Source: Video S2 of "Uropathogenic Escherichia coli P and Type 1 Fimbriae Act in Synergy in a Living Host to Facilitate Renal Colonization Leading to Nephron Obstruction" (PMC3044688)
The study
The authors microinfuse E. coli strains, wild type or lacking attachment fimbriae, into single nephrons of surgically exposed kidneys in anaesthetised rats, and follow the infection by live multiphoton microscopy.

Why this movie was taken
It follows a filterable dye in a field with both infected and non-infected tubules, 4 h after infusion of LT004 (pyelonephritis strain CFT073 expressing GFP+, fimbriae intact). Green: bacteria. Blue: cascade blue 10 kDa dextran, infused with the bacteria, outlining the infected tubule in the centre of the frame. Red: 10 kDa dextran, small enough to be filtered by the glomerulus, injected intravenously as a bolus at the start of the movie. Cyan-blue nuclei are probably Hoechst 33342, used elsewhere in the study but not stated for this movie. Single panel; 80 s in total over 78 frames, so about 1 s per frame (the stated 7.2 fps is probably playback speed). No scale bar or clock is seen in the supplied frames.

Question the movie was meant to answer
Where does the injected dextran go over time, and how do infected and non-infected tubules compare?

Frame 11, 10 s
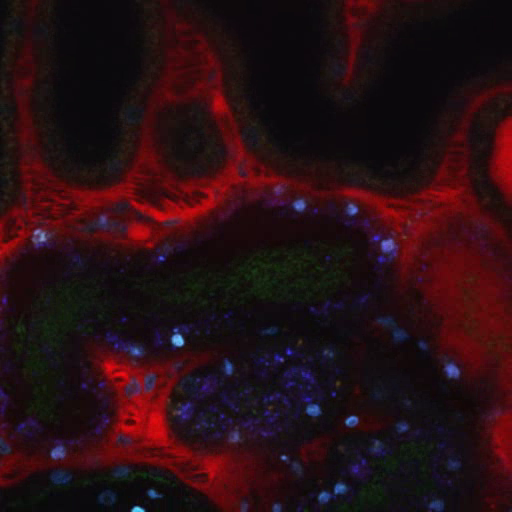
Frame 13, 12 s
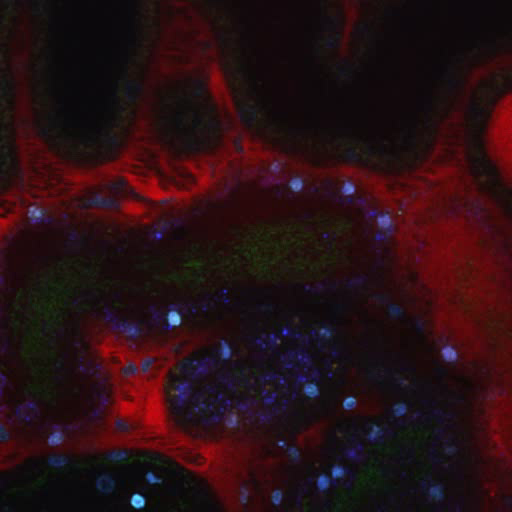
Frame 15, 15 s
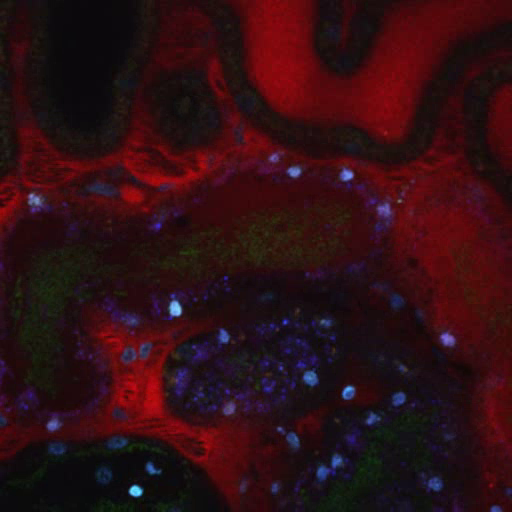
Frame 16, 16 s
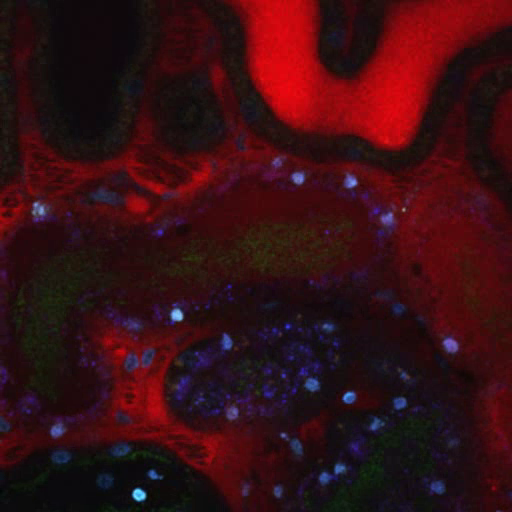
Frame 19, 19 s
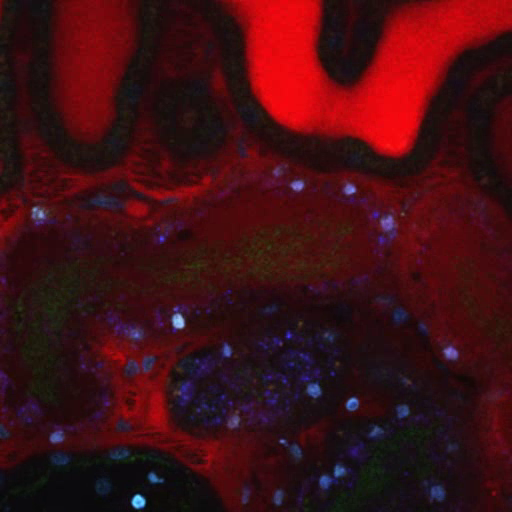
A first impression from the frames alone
Dextran overlaps epithelial nuclei of the infected wall within seconds while nearby interstitial nuclei seem to exclude it. Seen: nuclei in the infected wall show only nuclear label at baseline. They gain overlapping dextran signal by about 10-18 s, and one in the lower wall is strongly double-labelled by 64 s. The paired nuclei in the brightly labelled interstitial space near the dark lobe keep an almost pure nuclear signal to 80 s. Established: 10 kDa dextran can enter nuclei once it is in the cytosol, but intact plasma membranes exclude it on this time scale. Inference: infected epithelial cells were already permeable before the bolus, while neighbouring interstitial or endothelial cells were intact. That would place the dye inside cells rather than only between them, which the notes leave open. Out-of-focus signal above and below the nuclei could mimic overlap.

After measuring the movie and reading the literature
Injected dye over nuclei of infected kidney cells
In one infected rat kidney tubule, a small dye injected into the blood soon brightens nine measured nuclei in the tubule wall about as much as the cells around them, while nine nuclei outside the tubule mostly stay darker than their surroundings, which suggests, without proving it, that the infected cells were open to the dye.

The tests that would settle this, optical sections, a nuclear dye that only enters leaky cells, and a larger dextran, cannot be run on this movie. What follows is one plane of one field in one animal.

Four hours into infection, dye put into the blood colours the wall of the infected tubule while the healthy tubule wall above stays dark. The first reader asked whether the dye is inside the wall cells, judged by their nuclei. One trap had to be removed. Wall nuclei are red before dye arrives, because the blue stain spills into the red channel, so the vivid double label overstates the dextran. The spill is steady in a dye-free lobe.

With that subtracted, the contrast holds. At the end of the movie 9 of 9 measured wall nuclei had brightened at least 0.9 times as much as their surroundings, against 0 of 9 interstitial nuclei; at about 15, 29 and 50 s the counts are 8 against 1, 8 against 0, and 7 against 1. Random wall points without nuclei behave like the wall nuclei. The interstitial pair is not pure blue; it gains half the surrounding rise.

Several measurements pull the other way. One wall nucleus lagged (0.70 at about 15 s), two dipped mid-movie as focus changed, one interstitial nucleus exceeded its surroundings in one window, and deep nuclei scatter widely. Wall nuclei are also the brighter in blue, so the correction is larger for them; only one is near-matched, and it agrees. The difference between classes survives every disc size, bleed model and display gamma tried. The statement that wall nuclei fully equal the cell body does not: under one gamma they fall to 0.84-1.09.

The best reading is that these infected cells were open to 10 kDa dextran, so it reached cytosol and nucleus. Blur over small nuclei is the main rival. That membranes failed before the bolus, what made them fail, and that the interstitial cells are intact are all untested.

The source paper already says that dextran leaks into infected epithelial cells at 4 h and marks it in Figure 5A,E. What is left as new is the nuclear measurement and the interstitial comparison, which modestly favour 'into' over 'between' cells. Nuclear dye entry in leaky tubule cells is known with other dyes. A leaky nuclear envelope, hinted at by the contrast with permeabilised HeLa cells, remains a long shot. Neither other movie can test any of this: one starts red, the other has no red dye.

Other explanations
1. Out-of-focus dye, or dextran outside cells and in basal infoldings, over small nuclei: about 22%. For: single plane; interstitial nuclei still gain about 0.6 of their surround; wall nuclei tend to be smaller; under gamma 0.6 a shallow dip is possible (0.84-1.09). Against: no consistent dip in the wall at default scaling, and a clear one in interstitial nuclei.
2. Hoechst/codec bleed-through as sole cause: about 5%. Real and large before dye, but stable in the dye-free lobe, and the class difference survives bleed scaling.
3. Endocytosis: about 3%. Healthy 10 kDa uptake is vesicular and sub-apical; here the fill is diffuse.
4. Wall nuclei of infiltrating or detached cells: about 5%; no cell marker to exclude it, least so for the 3 edge nuclei.
Leak caused by imaging or the bolus cannot be separated in time; healthy tubules in the same field stay dark.

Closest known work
Nearest: PMC3044688 (opened, the source): same movie and same leak into infected epithelial cells. Left as new: only the nuclear measurement with interstitial nuclei as internal comparison.
PMC11020410 (opened): 10 kDa dextran enters nuclei of permeabilised HeLa cells, to below the cytoplasmic level; in vitro.
PMC1810561 (opened): impermeant nuclear dye marks necrotic proximal tubule nuclei in perfused rat kidney; different dye and insult.
PMC8988037 (opened): review; propidium iodide marks leaky tubule cells, and healthy 10 kDa uptake is vesicular.
PMC8050301 (opened): rat ischaemia-reperfusion with 4 and 150 kDa dextrans; reports little low-weight dextran entry into proximal tubules, unlike here.
PMC10117878 (opened): UPEC tubule-on-chip; searched passages gave nothing on dextran or host nuclei.
PMC10066218 (opened): decellularised kidneys; 150 kDa dextran and Hoechst; searched passages do not address dye in injured nuclei.

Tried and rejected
Raw red in nuclei: rejected, bleed-through precedes dye. Nuclear lag as a measure: half-rise differences range from -3.8 to +5.2 s in shallow wall nuclei, during the drift period. Ratios while ring rise is near zero (early frames, early deep loop, dark lobe): unstable. Local recentring on blue jumps to other objects in places (interstitial nucleus 24), so counts use fixed positions. S3 nuclear ratios: no baseline, apical dextran confuses masks. S1 as a control: no red dye. Figures 1 and 3 as a 500 kDa size control: not comparable. Searches found no intravital report of dextran in nuclei of infected or injured tubules, but cover titles and abstracts only.

